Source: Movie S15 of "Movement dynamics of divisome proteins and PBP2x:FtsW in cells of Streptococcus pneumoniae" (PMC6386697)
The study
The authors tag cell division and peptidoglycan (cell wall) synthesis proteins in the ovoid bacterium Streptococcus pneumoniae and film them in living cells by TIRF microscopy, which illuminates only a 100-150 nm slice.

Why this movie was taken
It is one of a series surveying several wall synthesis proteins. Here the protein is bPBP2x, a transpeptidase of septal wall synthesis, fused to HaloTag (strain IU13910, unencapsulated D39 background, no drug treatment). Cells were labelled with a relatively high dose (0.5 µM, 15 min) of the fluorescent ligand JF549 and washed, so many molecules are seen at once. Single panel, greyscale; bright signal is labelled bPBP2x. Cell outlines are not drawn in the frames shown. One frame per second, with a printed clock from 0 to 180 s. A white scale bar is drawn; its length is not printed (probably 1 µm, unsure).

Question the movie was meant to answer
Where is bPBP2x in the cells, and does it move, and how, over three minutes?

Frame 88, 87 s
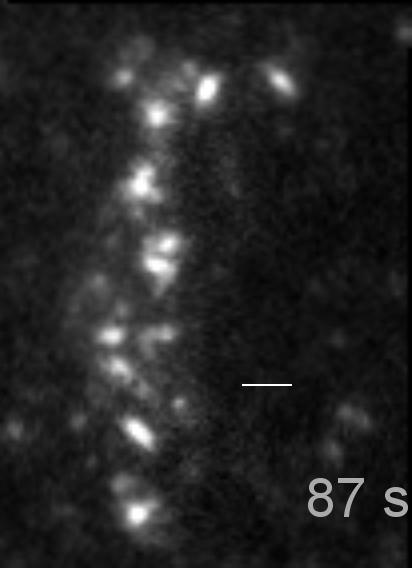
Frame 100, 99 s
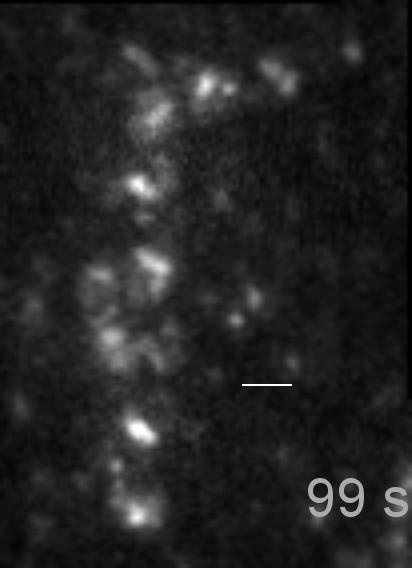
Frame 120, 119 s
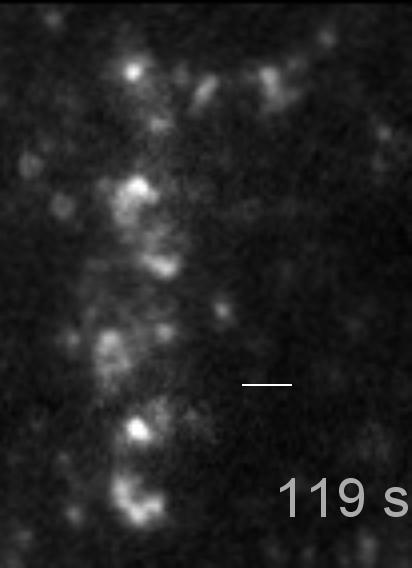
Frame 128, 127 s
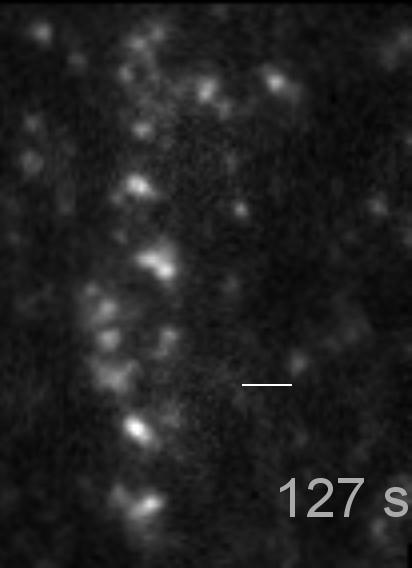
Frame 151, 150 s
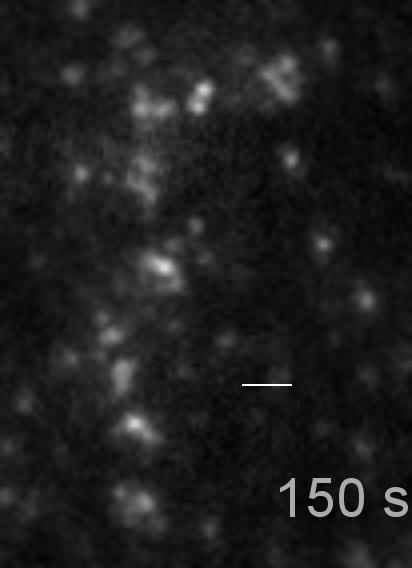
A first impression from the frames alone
Balance of bPBP2x appears to shift from a septum to a flanking band within one movie. Seen: early on (0-41 s) this cell's septal focus dominates. At 82 s and 92 s a distinct band lies about 0.55-0.6 µm along the cell (if the bar is 1 µm) and is wider across the cell than the septal focus. At 106-108 s the band equals the septum in brightness, and at 149-150 s and 180 s it matches or exceeds it. Known: PBP2x relocates to daughter equators late in the pneumococcal cycle. Inference: the movie may catch part of this hand-over, with septal occupancy falling while a wider young ring gains, on a scale of tens of seconds to minutes. The flank on the other side is less regular, which would make the hand-over asymmetric between the two daughters. Unequal TIRF height and bleaching noise remain alternatives.

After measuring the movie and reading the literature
No clear hand-over of a wall-building enzyme
In one dividing pneumococcus (1 of 1 cell claimed), a band of the wall-building enzyme PBP2x beside the division site brightens relative to that site for about a minute and then partly fades, but the division site's share of the signal stays steady, so the movie does not show the enzyme being handed over.

Pneumococci divide at a mid-cell septum and, late in the cycle, send wall-building proteins to the equators of the two daughters. The first reader thought this movie caught that transfer for bPBP2x in one cell. The tests that would settle cause (cell height, outlines, an FtsZ or MapZ marker, longer filming) cannot be run on this file, and the key test that can be run, a falling septal share, came out against the claim.

The band is real. It lies 0.5-0.7 µm from the septum, is wider than the septal focus, and is present in all 12 time blocks, so it does not appear at 82 s. The source paper marks this very band in Fig. 7A, with a kymograph.

The shift is partly there. Fitted band/septum brightness is 0.53 at 20-60 s, 1.03 at 100-140 s and 0.56 at 140-181 s. Integrated over area, the band equals or exceeds the septum in 29 of 35 frames at 115-150 s but only 12 of 31 afterwards. Without the first 20 s, whose background is clipped to black, the overall trend is not significant (p=0.13).

It is not a hand-over. After 20 s the septum's integrated share of the three bands is flat (0.33-0.38, p=0.93). The flank that changes significantly is the other one, which falls (p=0.005). The left septum fades like four other septa pooled (p=0.51), though results against single neighbours differ in direction. The band's own signal declines from 78 to 37, and septum and band fluctuate together (r=+0.45).

The measurement can find a shift. One DivIVA cell in Movie S13 falls from 0.60 to 0.33 in septal share, and one GpsB equatorial band in S11 rises 18 to 50 while the adjacent focus falls 38 to 21. Both cells were picked by eye. The paper plots equatorial rises for both proteins in Fig. S19, but not bPBP2x.

The best-supported reading is an established equatorial ring whose signal varies because few labelled molecules occupy the TIRF slice, with shared signal loss and possibly a slight tilt, which would explain one flank gaining share while the other loses it. That mechanism is inferred. The hump exceeds frame noise, so a one-sided transient recruitment is not excluded, but it is one event in one cell.

Late relocation of bPBP2x is in the source and in PMC12214887. No second saturation-labelled bPBP2x movie is listed. What remains new is small: one ratio curve showing no sustained transfer.

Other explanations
1. True septum-to-band hand-over (about 8%). For: right place; late relocation is established; post-hoc 20-141 s rho 0.56; integrated band exceeds septum in 29/35 frames at 115-150 s. Against: septal share flat, band not gaining in absolute terms, ratio falls back, positive septum-band correlation, and two other-protein cells show what a sustained shift looks like.

2. Tilt or height change in the TIRF field, lowering one flank towards the glass and raising the other (about 15%; may coexist). For: the upper flank falls (p=0.005) as the lower gains share; septum +7 px, band about +14 px, septum below -6 px along y. Against: the ratio falls back while displacement continues; no z data, so undecided.

3. Display clipping or saturation. Explains part of the first 20 s (dropping them takes p from 0.04 to 0.13), not the hump, which survives offsets of ±15.

4. Band belongs to a separate cell (about 2%). No outlines in the movie; the spacing, width and Fig. 7A marking fit a daughter equator.

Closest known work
Nearest: PMC6386697 (source, opened). Same: this band shown as an equatorial ring with kymograph, late relocation in demographs, equatorial intensity rises for GpsB and DivIVA. Left as new: only a septum/band ratio for bPBP2x in one cell, and it shows no sustained shift.
PMC12214887 (opened): mNeonGreen-PBP2x and FtsW at mature and equatorial rings, relocating late by demograph. The passages read contain no single-cell relocation trace.
PMC8687745 (opened): FtsZ/EzrA regulation; passages read do not cover PBP2x relocation.
PMC8575487 (Perez 2021): not in the open collection, so not checked.
PMC10653890, PMC11481917: seen in searches, not opened.

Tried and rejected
- First registration failed on a library argument; replaced by band-passed cross-correlation.
- Whole-movie trend (p=0.04) depends on the clipped first 20 s.
- My first report called the septal share "about half"; that used ROI means. Integrated over area it is about a third; both are flat after 20 s.
- Septum-band anticorrelation: not found, r=+0.45.
- Outward band movement (26.5 to 33.0 px): not claimed, since neighbouring septa also shift and late blocks are dim.
- Same ratio around other septa: 1 of 5 other septa (right cell) also rises on both sides (rho 0.47, 0.49), because that septum fades.
- S13 was first measured with fixed boxes, then tracked: same result.
- S22 too sparse for a ratio (visual judgement).

